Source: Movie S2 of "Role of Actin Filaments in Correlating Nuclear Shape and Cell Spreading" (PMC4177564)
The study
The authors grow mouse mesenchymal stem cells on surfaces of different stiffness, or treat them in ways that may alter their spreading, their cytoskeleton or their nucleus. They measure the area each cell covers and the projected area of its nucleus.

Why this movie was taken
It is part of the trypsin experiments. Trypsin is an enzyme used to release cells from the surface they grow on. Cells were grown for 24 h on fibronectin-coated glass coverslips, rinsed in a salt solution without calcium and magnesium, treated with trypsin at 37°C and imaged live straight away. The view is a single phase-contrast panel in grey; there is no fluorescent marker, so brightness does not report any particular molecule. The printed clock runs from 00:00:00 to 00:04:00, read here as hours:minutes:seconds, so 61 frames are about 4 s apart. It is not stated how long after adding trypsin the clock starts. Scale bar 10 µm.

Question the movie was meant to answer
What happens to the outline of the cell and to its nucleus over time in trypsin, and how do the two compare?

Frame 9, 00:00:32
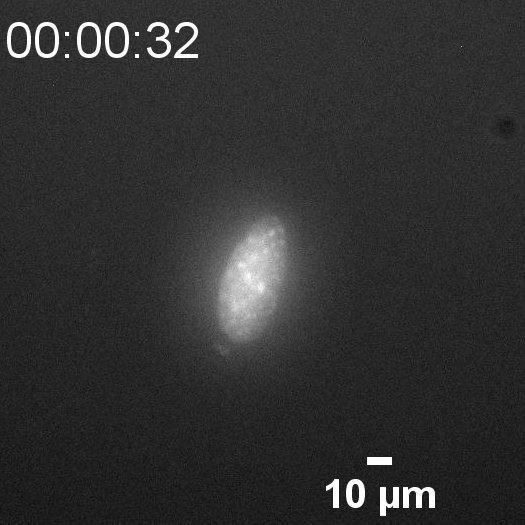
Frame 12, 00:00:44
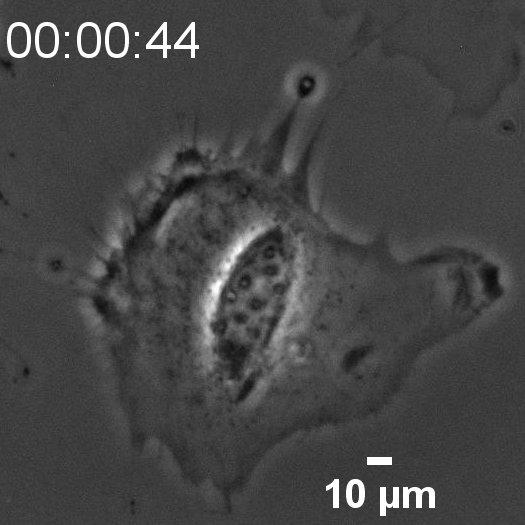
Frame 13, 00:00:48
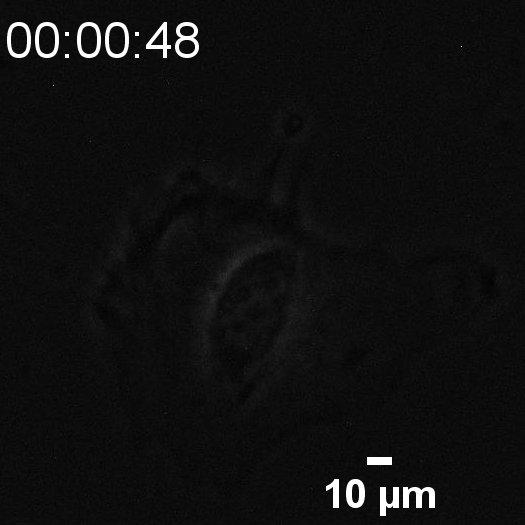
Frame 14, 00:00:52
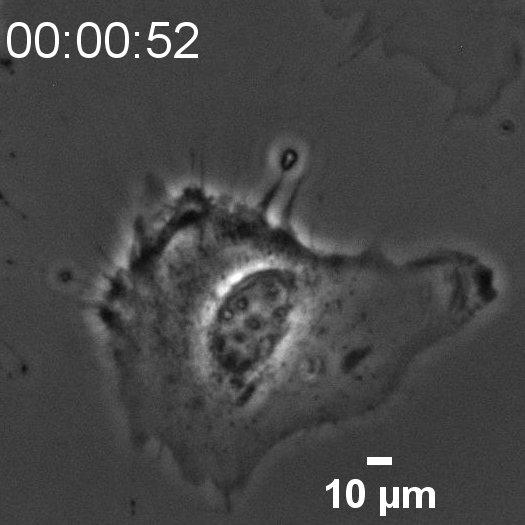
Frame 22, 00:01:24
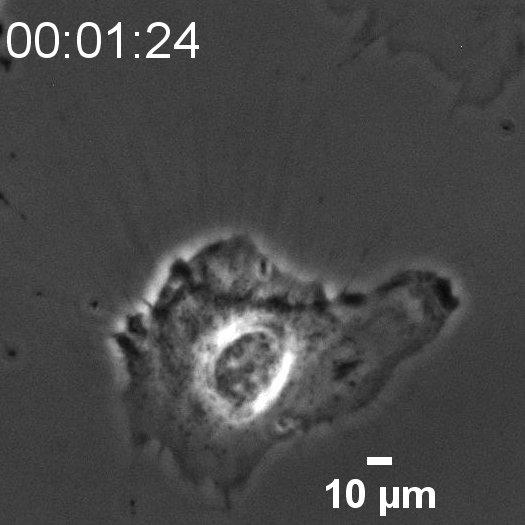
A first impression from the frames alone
The nucleus loses area only during the fast collapse, then holds it while the cell area roughly halves again. Seen: chromatin goes from about 47 by 25 µm at 00:24 to 00:32 to about 37 by 25 µm by 01:04 to 01:08. It stays near 38 to 39 by 23 to 24 µm at 02:32, 03:20 and 03:52, although the cell outline keeps shrinking. Simple proportional coupling would predict continued shrinkage. Inference: the nucleus may have released its elastic stretch, the load on it may have fallen below a threshold, or a stiff lamina and a limited volume may stop further change.

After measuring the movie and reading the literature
Nucleus stops shrinking before the detaching cell does
In one stem cell being released from glass by trypsin, the visible area of the nucleus drops by about a quarter in the first minute and is about the same later on, although the cell outline loses roughly another half of its area, a pattern the authors had already plotted for three cells.

A well-spread stem cell holds its nucleus flat. When trypsin cuts the attachments, the cell edge recoils and the nucleus narrows in projection. The question is whether the nucleus keeps following the cell or stops early.

Two tests cannot be run here. There is no nuclear image between 68 and 152 s, when most of the later cell shrinkage happens, and there is no height or volume. So the plateau is seen at its ends, and its cause is inferred.

Within that limit the observation holds in the one cell filmed (1 of 1). Eight of 61 frames show DNA fluorescence. Nuclear area is 6375 and 5601 px at 24 and 32 s, 4381 px at 68 s, and 4233-4367 px from 152 to 232 s: a fall of about 27%, then little change. Over nine settings the late frames lie from -5% to +1% of the 68 s value. Edge sharpness is steady, so growing blur does not explain it. Hand outlines of the cell fall from 59,767 px at 72 s to 29,149 at 148 s and 26,181 at 236 s, a further 51-56%; a mask that includes the bright halo gives 41-45%.

Some measurements go against a strict plateau. The nucleus still loses 3-4% between 64 and 68 s. Outer contours fall by 8.5% and low fixed grey levels by up to 17%, partly glow. A slow loss of about 5% remains possible. Nor is the nucleus static: its aspect ratio rises from about 1.4 to 1.6 and it turns about 40 degrees. The printed scale does not fit the paper's areas, so only ratios are used.

The likeliest cause is ordinary: the flattened nucleus is unloaded in the fast recoil and rounds up until its volume sets a floor. The paper states that volume is unchanged after trypsin, but the image for this, Fig. S6, could not be opened. The later re-elongation speaks against simple relaxation to a sphere and leaves room for squeezing by the retracting cell, as PMC8730821 proposes. The movie cannot separate recoil, load threshold and stiff lamina.

The source paper already plots the result. In Fig. 4, the nuclei of two of three cells reach their final area by 80-100 s, when their cell areas still have 25-30% of their change to go; the third shows the cell finishing first, with a nuclear dip. The text does not word the early plateau. Strict proportionality was not the paper's relation either, since its fit has a positive intercept. No other movie opened repeats the treatment. It is real, already in print, and of low interest.

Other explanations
1. Shaping by the retracting boundary or crowded cytoplasm (about 20%). PMC8730821 attributes rounding in trypsinised cells to compressive stress from the retracting boundary. FOR: nuclear change coincides with fast retraction; later the nucleus turns about 40 degrees and re-elongates. AGAINST: area hardly responds to the halving after 1:12. Not separable in one cell.
2. Dip and recovery inside the 1:08-2:32 gap (about 20%, compatible with either cause). FOR: undershoot is named in the Fig. 4 legend and cell 3 dips to about -0.25. AGAINST: the two ends agree within about 5%. Cannot be run: no frames.
3. Slow continued shrinkage of about 5% (about 30%, compatible with either cause). FOR: 1:04 to 1:08 still falling; 30% contour, steepest edge and low fixed levels go lower at 3:20. AGAINST: most rules rise again at 3:52.
4. Saturation, glow or defocus fakes the plateau (about 7%). FOR: clipped centres and some rim pixels. AGAINST: three rules and nine settings agree; rim-normalised edge slope is steady; the same rules detect the 27% fall.
5. Tilt of a non-spherical nucleus keeps the projection constant by chance (about 8%). FOR: rotation and higher aspect ratio. AGAINST: stable over three late times. Untested without height.

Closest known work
Nearest: PMC4177564 (source; passages and figures opened): same experiment, and the early plateau is plotted for cells 1 and 2. Left as new: only the later turning and re-elongation at near-constant area, in 1 cell. PMC8730821 (passages opened): nuclear rounding in trypsinised cells; its limit, where nuclear height becomes independent of cell area, lies at LARGE spreading, not at the rounded end. PMC10308086 (passages opened): constant volume and excess lamina area set limiting shapes; no trypsin time course in the passages read. PMC4157833 (passages opened): sigmoid trypsin de-adhesion of cell area; no nuclear measurement found in passages. PMC10165398 (passages opened): cell rounding in detachment, end-point nucleus height. PMC12910434 and PMC9376816: search openings only.

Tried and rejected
Low-gradient cell outline: took in retraction fibres and background. Higher-gradient outline: loses thin lamella early and includes halo late; kept only as a second late estimate. First draft compared early polygons with late masks; replaced with polygons throughout. Fixed grey-level nuclear areas: depend on lamp and glow, but reported because low levels go against a strict plateau. First edge-sharpness ratio used a clipped maximum; replaced by rim-normalised slope. Dark spindle in phase contrast as a nuclear proxy: longer than the fluorescent nucleus. Integrated DNA signal: clipped. S1 nuclear areas jump with display brightness; only the overall trend used. Matching this cell to a Fig. 4 cell: not possible, scale does not fit.

